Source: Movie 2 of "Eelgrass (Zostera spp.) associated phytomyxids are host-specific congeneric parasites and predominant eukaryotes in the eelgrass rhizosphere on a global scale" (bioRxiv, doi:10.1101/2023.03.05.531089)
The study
The authors examine phytomyxids, single-celled parasites that live inside plant cells, in three eelgrass species. They describe the parasites' life stages by light and electron microscopy and compare their rRNA genes.

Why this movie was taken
It is part of the description of secondary zoospores, the biflagellate cells (two flagella of unequal length) that come from galls in the root hairs. Pieces of root were kept in filtered seawater in the dark at 20°C for 24 h, and the released zoospores were viewed live by light microscopy at 400–1000x. Single panel, transmitted light; no stain or fluorescent marker is mentioned for the zoospores. The host is not stated for this file: Movies 1 and 2 are cited together for zoospores from Zostera marina and Zostera japonica, and by order this one may be from Z. japonica, but that is unsure. The small dark particles around the cell are not identified. No scale bar, clock or frame interval is given.

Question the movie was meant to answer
What does a living zoospore look like, what can be seen of its flagella, and how does it behave over time?

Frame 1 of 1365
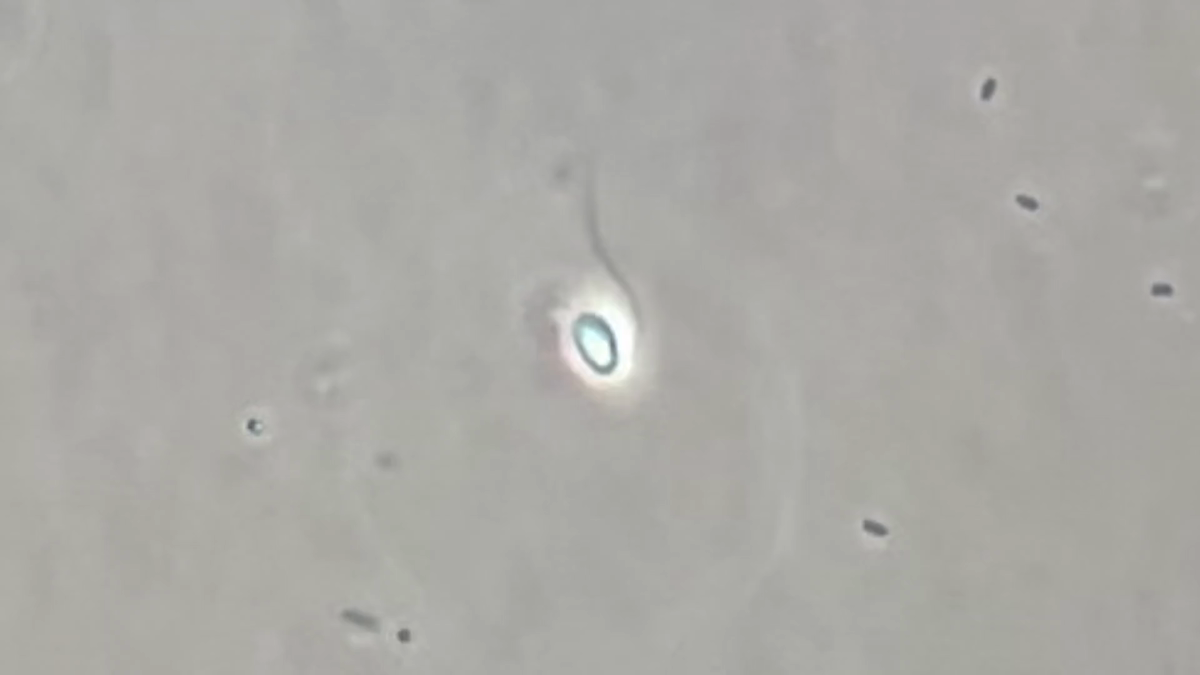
The system is a secondary zoospore, the swimming dispersal stage of a phytomyxid that otherwise lives inside eelgrass cells. It was released from a root-hair gall and must find a new host before its reserves run out, since zoospores of this group are not known to feed. In phytomyxids generally, the zoospore is wall-less and swims with two unequal flagella, each driven by dynein sliding microtubule doublets within an axoneme; the longer one typically trails while the shorter one points forward. In related plant parasites the zoospore then attaches to a host cell, encysts and injects its contents. No host tissue is in view here, so the movie can test flagellar action and swimming, but not infection.

At this moment the zoospore is a compact, smooth ovoid, and one long flagellum extends from beside the body for nearly three body lengths in a single shallow curve. That gentle bend suggests a slow beat or a pause, though one frame cannot show motion. The short flagellum is not resolved; the faint smudge on the opposite flank could be it, beating or out of focus, but that is a guess. The bright halo is probably phase contrast and hides the flagellar insertion. The scattered small rods are probably bacteria.

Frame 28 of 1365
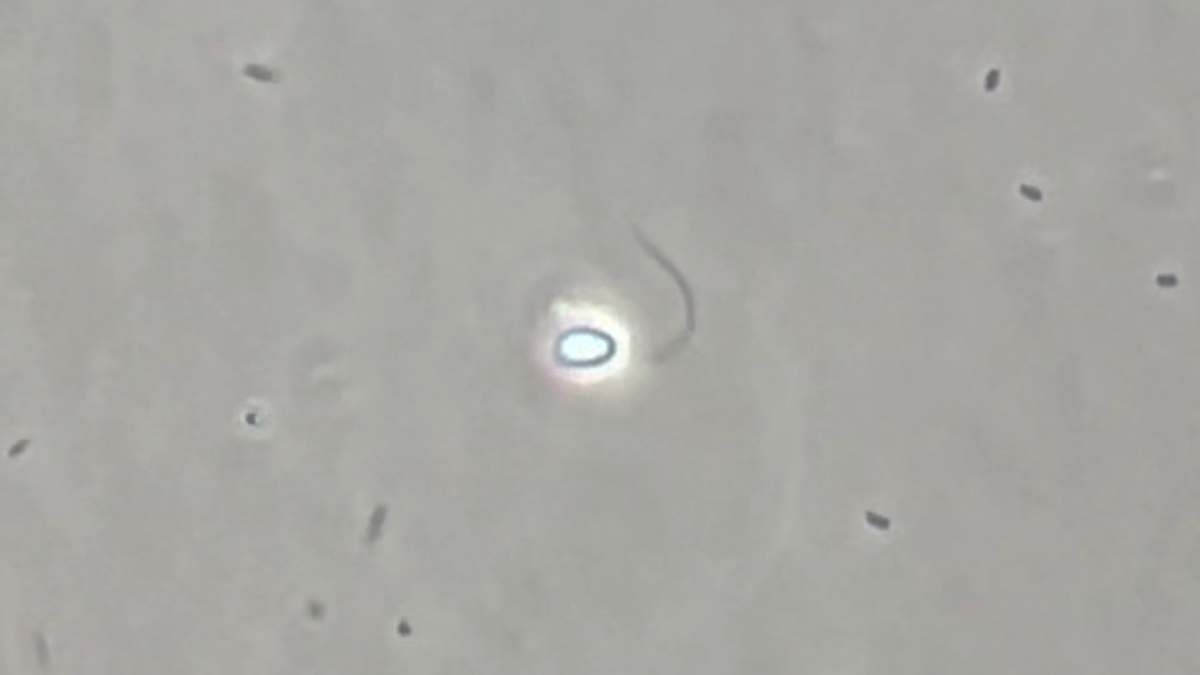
The zoospore is reorienting rather than travelling: its body pivots through roughly a quarter turn while its centre shifts by less than a body length. After a slight tip the other way, the turn runs in one direction, quickest in the middle and easing off once the cell lies crosswise. Meanwhile the long flagellum goes from a shallow curve to a deep hook near its base. Dynein activity biased to one side of the axoneme probably makes this bend. At this scale drag dominates, so a flagellum pushing sideways on water turns the body without carrying it far. Several nearby rods hold their places, arguing against bulk flow, although random rotation or a loose attachment to the glass could contribute.

The near end of the flagellum now curves toward one pole, so it probably inserts there rather than beside the body, as I first suggested; the halo still hides the junction. The smooth bend supports slow action, not rapid swimming waves. The short flagellum remains unresolved.

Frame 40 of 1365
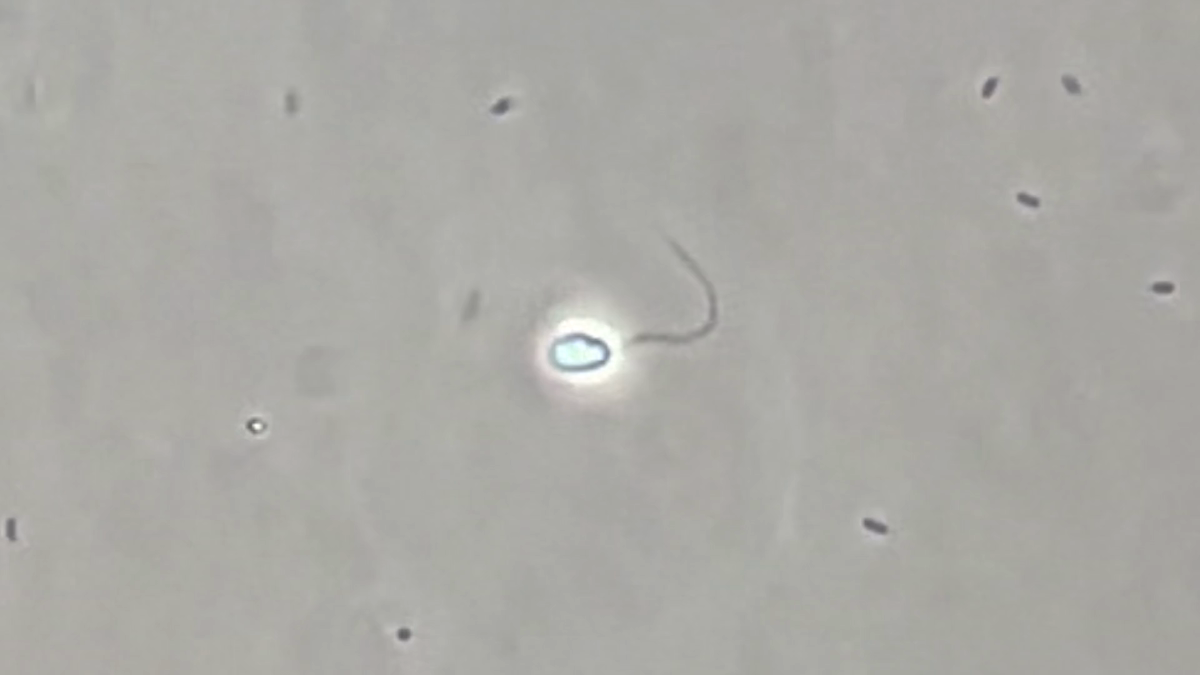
The zoospore has stopped turning, and its long flagellum is now passing a bend outward. The curve that began near the base tightens and shifts toward the tip over the interval, leaving a nearly straight proximal stretch that points at one pole of the body. This is what a base-to-tip wave would look like, with the zone of dynein-driven sliding moving along the axoneme, though it is only part of one bend and not yet a beat cycle. The straight stretch strengthens the case for insertion near that pole.

The body barely moves relative to the stationary rods, so this stroke yields little thrust, or the cell is lightly held by the glass; its unchanged orientation fits either. One rod meanwhile travels past the zoospore while its neighbours stay put, supporting swimming bacteria rather than flow. The notch in the body outline and the smudge on its flank come and go, probably with focus, so neither shows a shape change or identifies the short flagellum.

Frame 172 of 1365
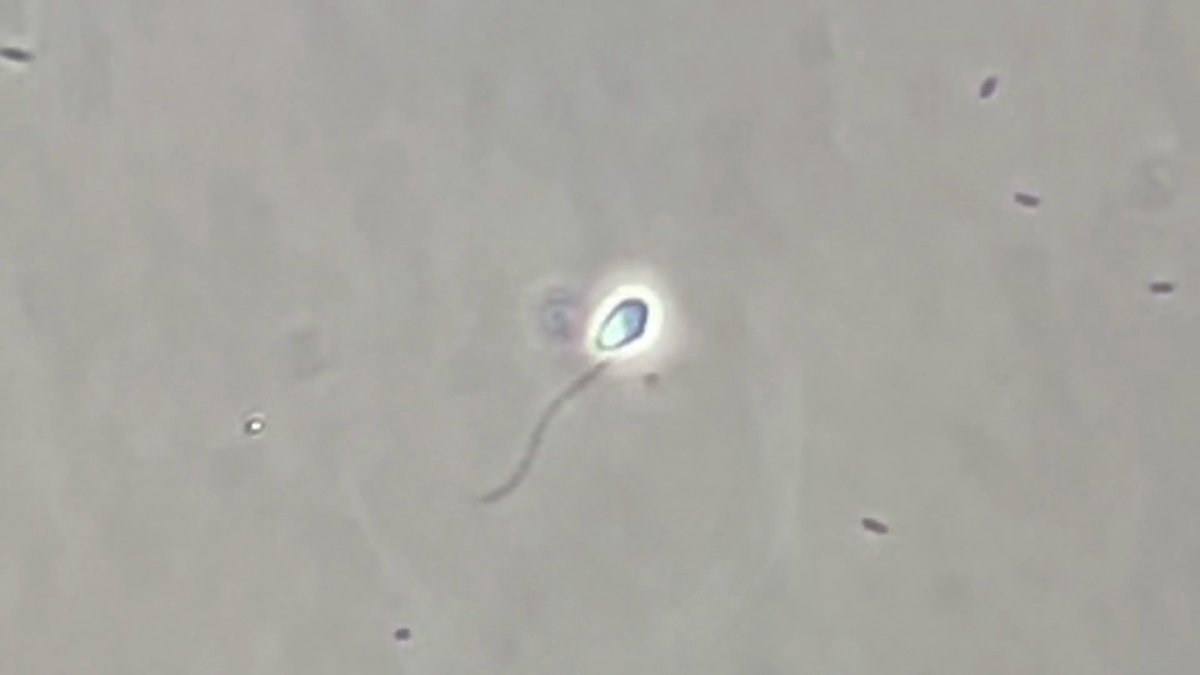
The zoospore turns again, so the stop I described was only a pause. Its flagellar pole swings through about half a turn to face the opposite way, then swings back partway, while the body centre shifts by less than a body length. The long flagellum forms a deep hook near its base, folds back alongside the body, then opens into a shallow S that points away from the cell. One-sided dynein activity, followed by its release or a switch to the opposing doublets, would make such a hook and unfold it. The forces probably rotate the cell as bends form and relax, giving little net travel. A loose hold on the glass remains possible, but it would have to permit pivoting.

Through these turns the flagellum stays tied to the narrower pole, supporting polar insertion. The flank smudge holds its place in the field as the body turns, so it is not the short flagellum, which remains unresolved. A particle briefly overlapped the flagellar base, then was gone; it is not a swelling.

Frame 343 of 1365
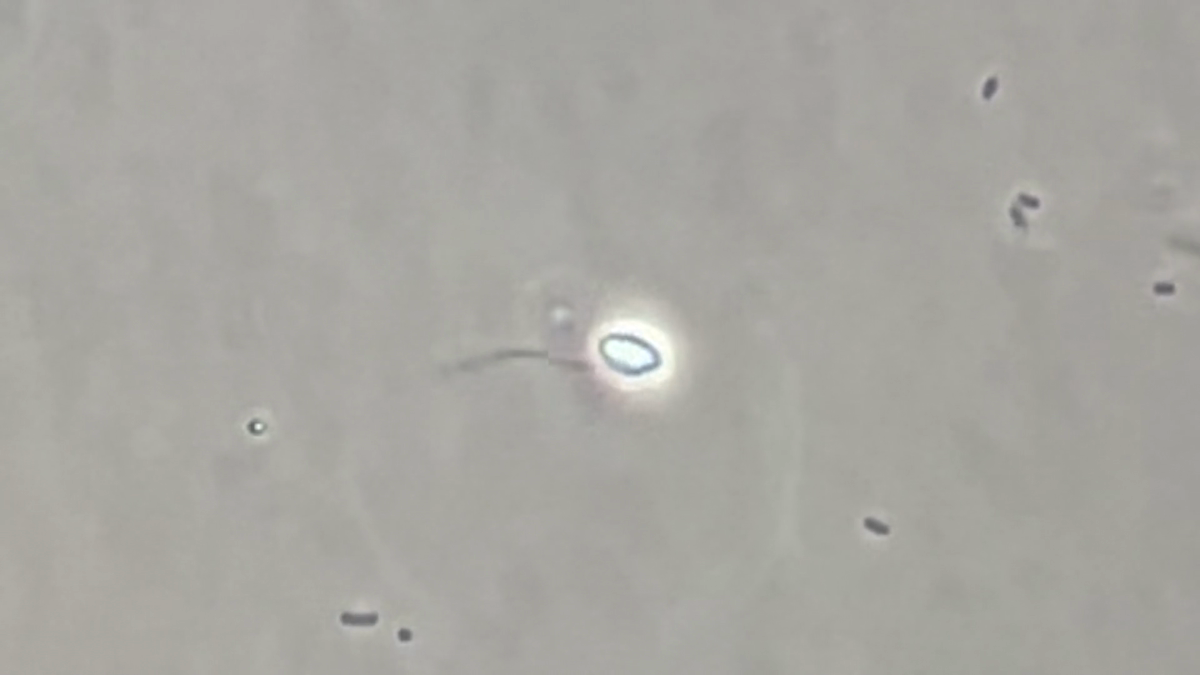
The zoospore makes one more turn, then goes quiet. Its flagellar pole first rocks back and forth, then snaps through more than a third of a turn as the long flagellum bends into a hook; the pole then swings back by about a quarter turn as the hook opens. This again couples bending to body rotation. For the rest of the interval the body hardly moves, while the flagellum stays extended from the narrower pole, first almost straight and then gently curved. Dynein-driven sliding is therefore probably weak or balanced across the axoneme, although fast beats between sampled moments could be missed. This looks like a rest between bursts. A light hold on the glass could still help, but nothing shows attachment or encystment.

During a brief refocus, a dark spot shows inside the halo at the narrower pole. It could be where the flagellum inserts or a short flagellum seen end-on, but no separate shaft can be followed. The body interior then turns pale, most likely because the cell rolled or changed height, not because its contents changed. Swimming rods pass close to the cell and flagellum without visibly displacing them. The break in the long flagellum is an image artefact.

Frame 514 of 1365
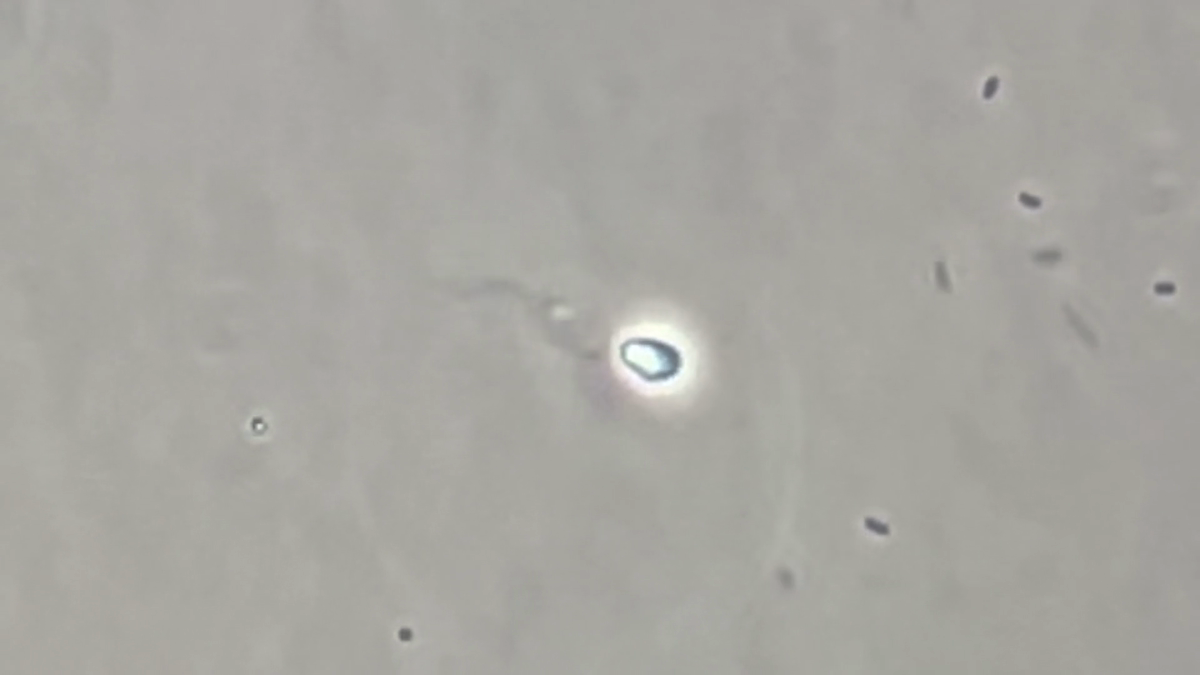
The zoospore ends its rest with another turn: its flagellar pole tips briefly the other way, whips over to well past a third of a turn from its starting heading, rocks partway back and out again, then returns more slowly almost to its starting direction. The long flagellum is nearly straight before the turn and arched by the end of the outward swing, so renewed dynein activity probably drives the burst. During the slower return it carries two opposite bends, forming a shallow S. Opposite doublet sets are therefore probably active in successive stretches of the axoneme, as in a travelling wave, but the sampled shapes do not show a complete beat.

The body also drifts about a third of its length away from the side where the flagellum lies, while neighbouring rods stay put. This could be weak thrust or random motion, and makes a firm hold on the glass less likely. The flagellum grows fainter along parts of its length, probably because it bends out of focus. The body's changing outline fits rolling or refocusing, and the short flagellum is still unresolved.

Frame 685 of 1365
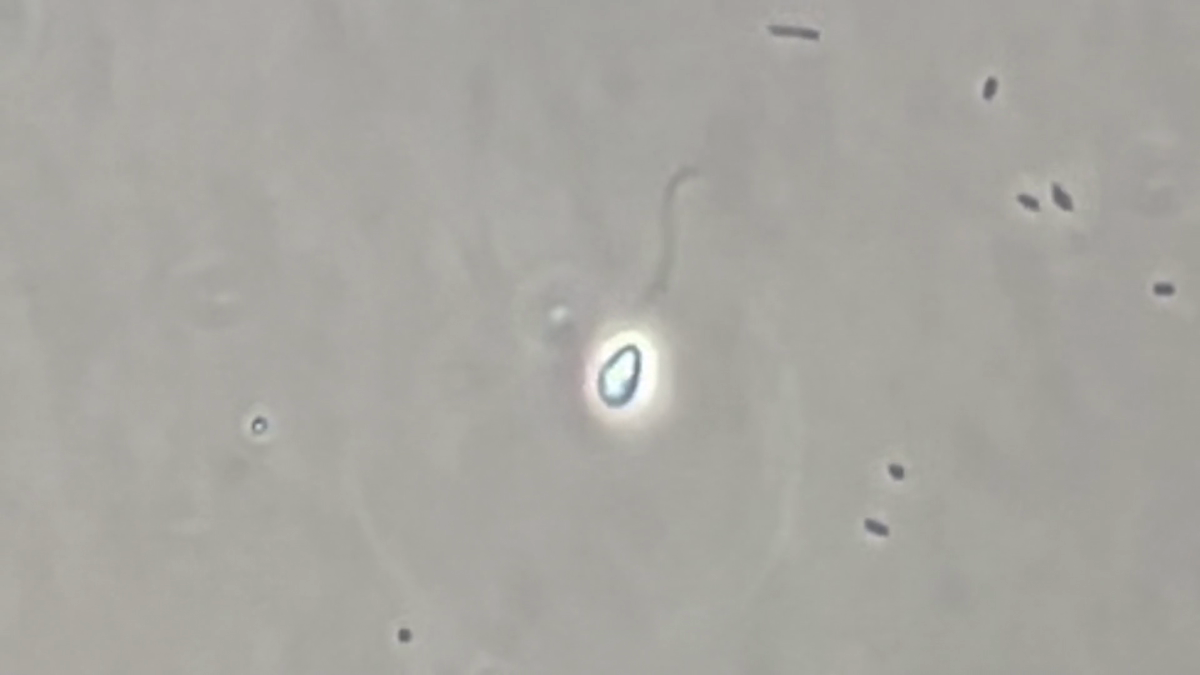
The zoospore makes its largest turn so far and then settles near a new heading while its flagellum keeps bending. Its flagellar pole swings through well over half a turn in two quick steps separated by a pause, and the long flagellum arches over, ending in a strong hook near its base. The pole then swings back by about a third of a turn as the hook opens, again coupling bend release to reverse rotation.

Afterwards the body only wobbles, yet the flagellum passes from a shallow S to one of opposite hand, then to a straighter shaft with a hooked tip. Dynein activity is therefore probably alternating between opposing doublets, with bends too small to turn the cell much. This is the best sign yet of two-sided bending, though not a complete beat.

The body shifts by about half its length at the start, undoing the earlier drift, so that drift was probably not sustained thrust. The flagellum briefly vanishes, and its tip later blurs, probably by leaving focus. The short flagellum remains unresolved.

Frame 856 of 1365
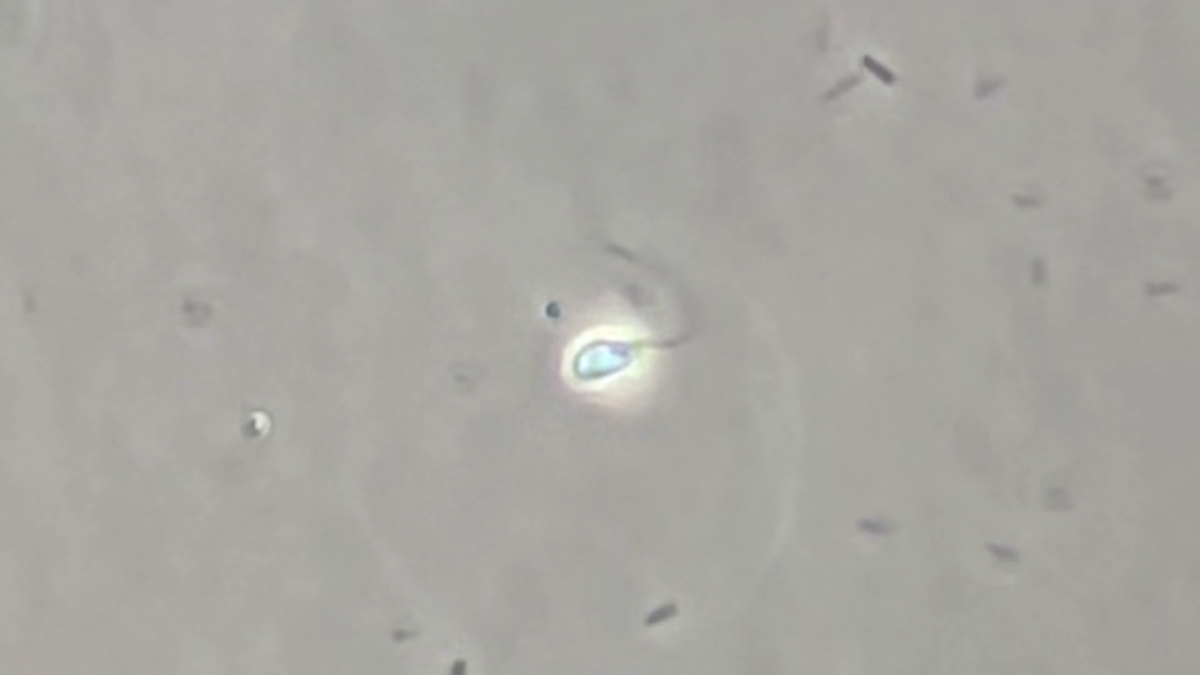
The zoospore rests for most of this interval, then turns again. At first it only rocks, while the long flagellum passes from a straight shaft with a hooked tip to a shallow S. Late on, the flagellar pole whips through well over a third of a turn, with the flagellum passing back alongside the body, then swings partway back to end about a quarter turn from where it began the burst. The flagellum finishes doubled back in a deep hook beyond a short, straight base. Resumed one-sided dynein sliding near the base probably drives this burst. The centre shifts by less than half a body length, so the cell still reorients rather than travels.

Refocusing lets the flagellum be followed right up to the narrower pole, the clearest evidence yet for insertion at or near it. It also resolves the flank smudge into a separate small particle. The dark patch that appears in the body is probably cell contents entering focus. A new faint smudge inside the hook could be a bacterium; the short flagellum remains unresolved.

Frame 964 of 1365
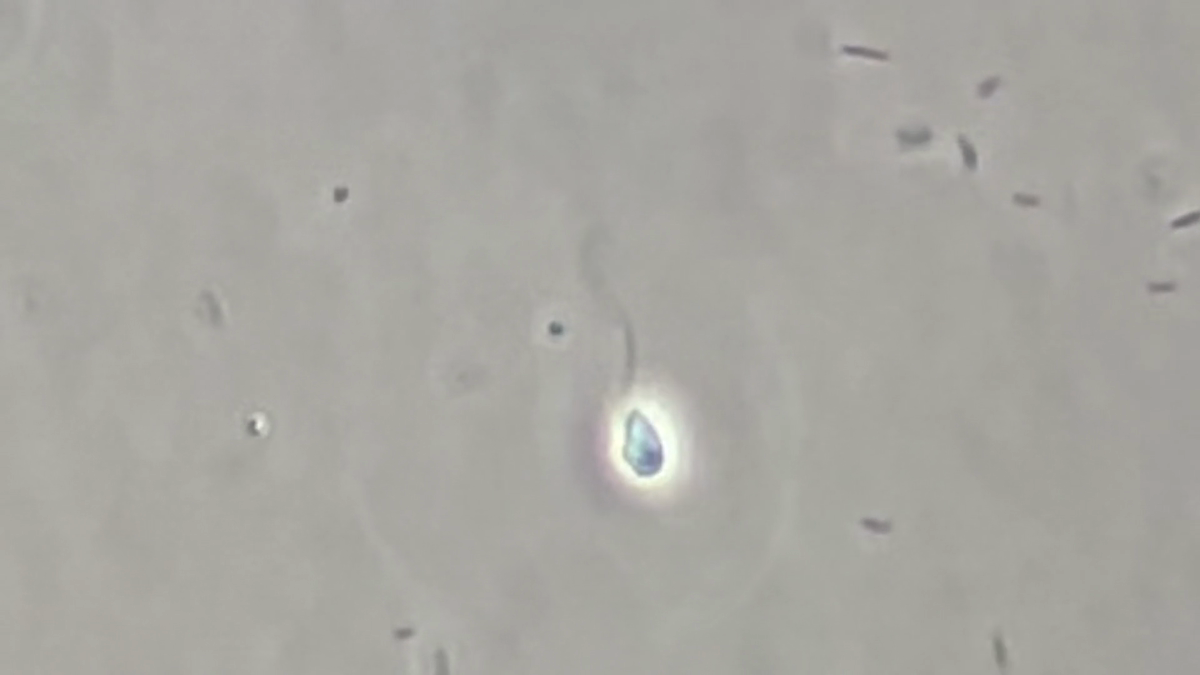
The zoospore now makes its largest net displacement so far, ending about one and a half body lengths from where it started. It creeps at first, then covers over half the distance late in the interval, broad pole leading and long flagellum behind. Stationary neighbouring rods argue against bulk flow, and such a shift makes a fixed hold on the glass unlikely. The trailing position fits what is known of the long flagellum in related zoospores, though one short shift could still include drift.

Before this move, the deep hook opens and the flagellar pole swings back, briefly reverses as the flagellum bends near its base, then continues to about a quarter turn overall. The flagellum ends as a shallow S, so dynein-driven bends on opposite sides probably provide some of the push, although no full wave is resolved.

A rod beside the flagellum soon lies clear of it, supporting a bacterium as the earlier smudge. A small bump on the body flank is ambiguous; the short flagellum remains unresolved.

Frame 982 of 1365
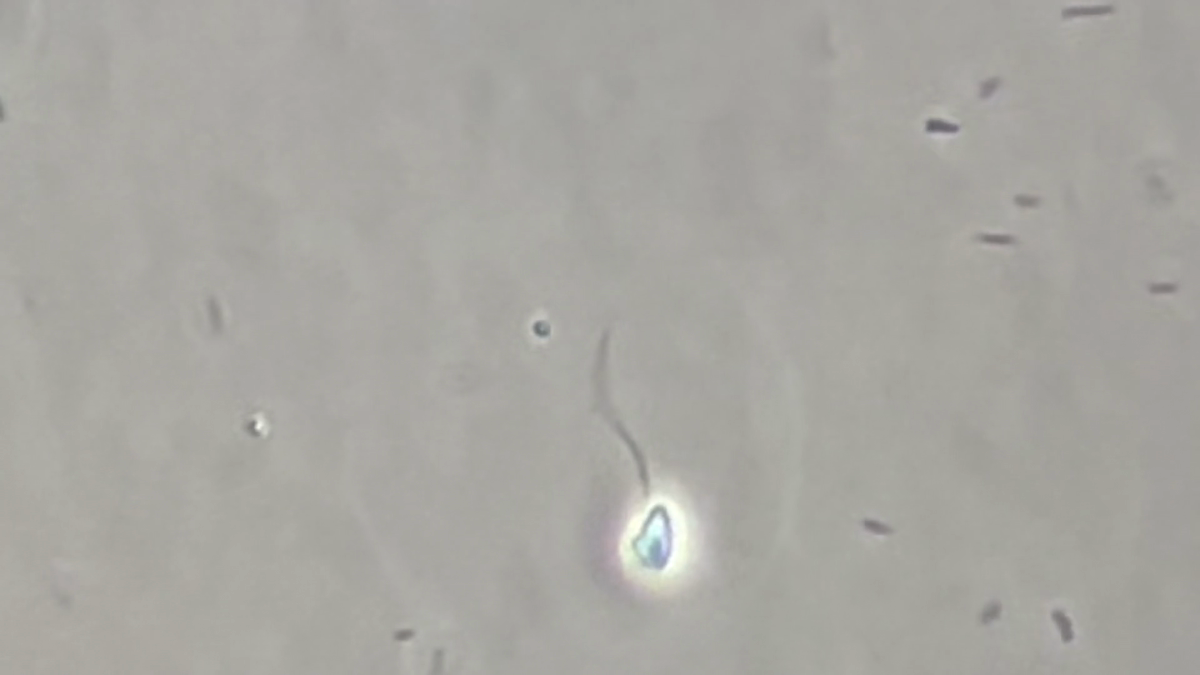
The zoospore is now swimming, not just reorienting: it continues in the direction of its last shift and covers about one and a half body lengths in far fewer frames. The broad pole leads and the long flagellum trails, while several nearby rods keep their places, so propulsion explains this better than drift. Earlier bursts mainly turned the body; here its heading changes only slightly.

Early in the run, the flagellum carries pronounced bends on opposite sides. It then flattens to a shallow S as the cell slows almost to a stop. Dynein sliding probably alternates between opposing doublets, giving enough bending for net thrust until the bends weaken. The flagellum finally bends more strongly again, but without further advance, so bending alone does not ensure travel. Propagation of a single bend remains unresolved.

The flank bump moves with the cell, suggesting part of its surface or something attached. It lies near the broad pole and does not identify the short flagellum.

